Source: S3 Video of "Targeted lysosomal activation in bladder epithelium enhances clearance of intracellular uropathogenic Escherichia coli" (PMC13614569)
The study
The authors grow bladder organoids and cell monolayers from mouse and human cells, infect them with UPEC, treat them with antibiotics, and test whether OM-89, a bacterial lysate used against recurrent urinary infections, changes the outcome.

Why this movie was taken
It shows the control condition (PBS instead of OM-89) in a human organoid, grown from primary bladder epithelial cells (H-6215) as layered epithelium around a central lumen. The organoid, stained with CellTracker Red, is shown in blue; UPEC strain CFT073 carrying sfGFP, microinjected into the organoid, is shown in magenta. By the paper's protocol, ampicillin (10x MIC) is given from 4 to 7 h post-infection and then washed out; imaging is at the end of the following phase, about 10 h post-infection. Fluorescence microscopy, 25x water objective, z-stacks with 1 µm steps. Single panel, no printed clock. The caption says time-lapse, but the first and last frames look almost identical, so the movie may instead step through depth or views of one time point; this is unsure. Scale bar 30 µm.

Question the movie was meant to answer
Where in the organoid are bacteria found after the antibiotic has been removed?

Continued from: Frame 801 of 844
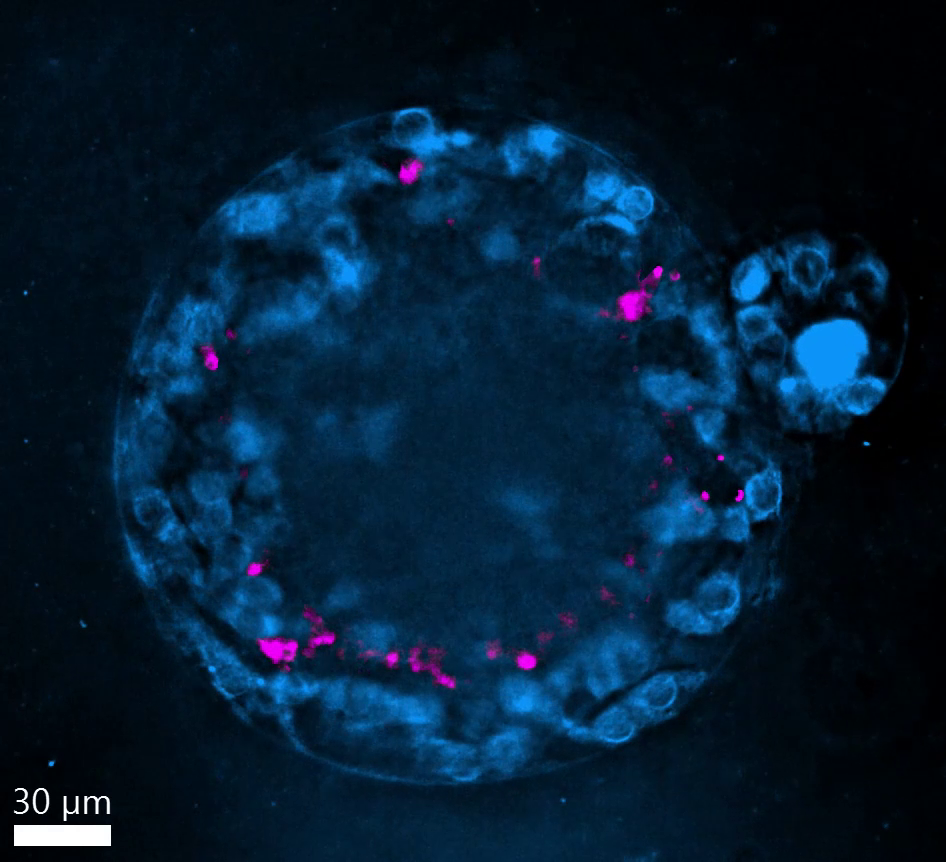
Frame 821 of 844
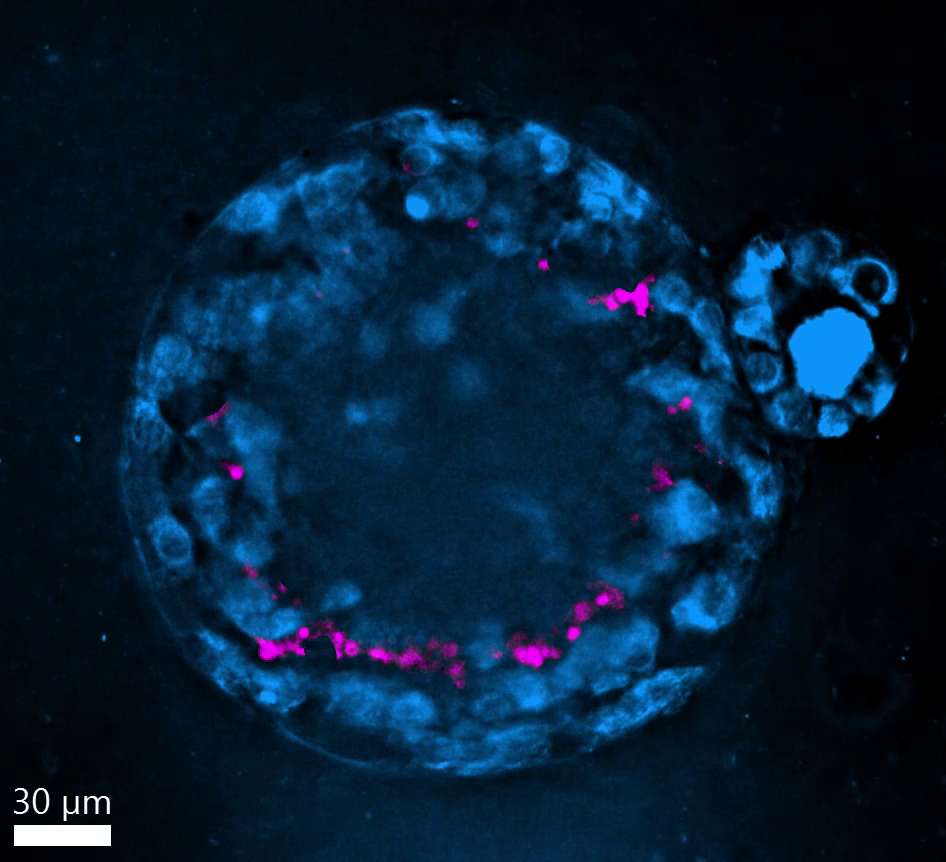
UPEC here trace the lumen-facing contour of the epithelium more than they fill individual cells. As the section returns toward its starting depth, the lower patches merge into a broken band about 110 µm long, matching the one seen early on. Its upturned end follows the luminal edge of a large, lobed CellTracker-stained cell without clearly overlapping it. Elsewhere the band arches over an unstained spot about 9 µm across, perhaps a gap or an unlabelled cell. This fits adherent bacteria or a surface film, though thin, poorly stained superficial cells could still contain them.

The three pocket foci fade by about frame 818, while a ragged patch strengthens luminal to the neighbouring cell. Beside the smaller organoid, the outward chain shortens and the core stretches toward the lumen. Neither shows retreat, because cell profiles change too.

The smaller organoid's central mass now has facets matching its surrounding cells, so stained material filling a small lumen is as likely as the compacted dead cells I suggested. It still lacks sfGFP.

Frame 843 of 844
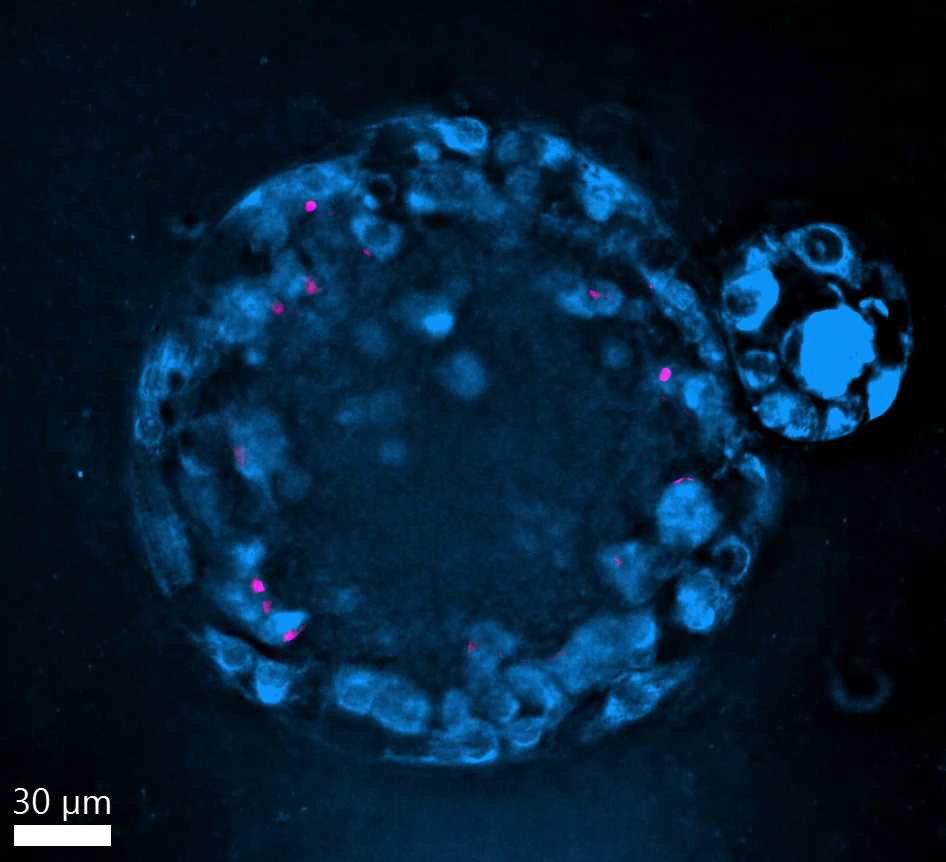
UPEC stay tied to the epithelium to the end. The broken band and the branched cluster beside the smaller organoid hold through frame 841, and the sparse arrangement of the first note then returns abruptly by frame 843. The displayed sfGFP area falls about 7.7-fold while the epithelial cells barely change. This does not fit late killing or a section leaving a thin layer of bacteria.

The signal that remains lies mostly over stained cells, where the surrounding CellTracker is about twice as strong as around the signal that is lost. The first and last views therefore probably show only sfGFP that coincides with CellTracker, which supports my early suggestion of a display switch. By this measure, only about one-eighth of the sfGFP area here overlaps well-stained cells.

The arc over one rounded cell is just the part of a larger cluster that meets the cell's edge; most of that cluster lay luminal to it at frame 841, favouring bacteria on its surface. Other foci overlap stained cells and remain candidates for intracellular survivors, although overlap in one section does not prove entry.

For this PBS control, sfGFP-positive bacteria persist in patches along and within the wall after washout, with the central lumen nearly clear. Neither viability, regrowth nor an OM-89 effect can be judged here.

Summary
The bladder epithelium forms a layered barrier around a lumen, and UPEC injected there meet its lumen-facing cells first. In other models, these bacteria bind and enter such cells, where ampicillin kills them incompletely (PMC3965547, PMC8354636). This movie almost certainly steps through one organoid and then shows the same sections backward, nominally about 10 h post-infection, so frame numbers mark depth, not hours. Images recur in reverse, down to their fine noise, with the turn near frame 425.

Frames 1 and 843 show sparse sfGFP, probably only the part that coincides with CellTracker. The fuller signal appears by frame 5: a broken band along the lining (29), clusters in the wall (51–99) and separate luminal-side patches (125–259). None are visible by 323. At 429 even stained cells are blurred, so weak bacteria could be missed. On return, foci reappear by 595 and retrace their earlier forms, with the band back by 821 and held to 841. The movie therefore shows bacterial distribution, not growth, killing or migration.

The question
Partly answered. After the stated ampicillin washout, sfGFP-positive UPEC lie in patches along the epithelium's luminal side and within its wall; none was detected within about 50 µm of the organoid's centre in sampled sections. Frames 29 and 821 show the band at the lining; 51 and 801 show foci around a pocket in the wall; 125 and 729 show separate patches and one focus at the basal boundary. Nearly the same section holds about 7.6 times more sfGFP area in frames 5 and 841 than in frames 1 and 843, so there most bacteria lie outside well-stained cell bodies, on the surface, in recesses or in poorly stained cells. Some foci do overlap cells (1, 75, 843). Without a membrane marker, intracellular location is unproven. sfGFP does not establish viability, and without earlier time points regrowth cannot be judged. The companion OM-89 organoid shows less sfGFP at its fullest section (about 90 versus 850 µm²), but one organoid each, with unknown display settings, cannot establish a treatment effect.

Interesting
First, three foci surround an unstained pocket about 11 µm across within the wall (51, 801). It could be a side lumen or cleft sheltering bacteria, or a large vacuole. Their position is fairly certain, the pocket's identity is not. Membrane, tight-junction and LAMP1 staining, with electron microscopy, would distinguish these.

Second, one focus sits at the outer, basal boundary (99–125, 729). It could mark passage across the epithelium or bacteria left by injection. Its presence is fairly certain, its route unknown. Imaging from injection onward, with laminin staining and non-invasive fimH-mutant bacteria, would test this.

Third, luminal bodies, probably shed cells, and the strongly stained body in the wall (203–259, 653) carry no visible sfGFP. Cell loss here may not remove bacteria, or may be unrelated to infection; confidence is low, since killed bacteria may have lost signal. Caspase-3 and anti-E. coli staining, compared with mock-injected organoids, would help.

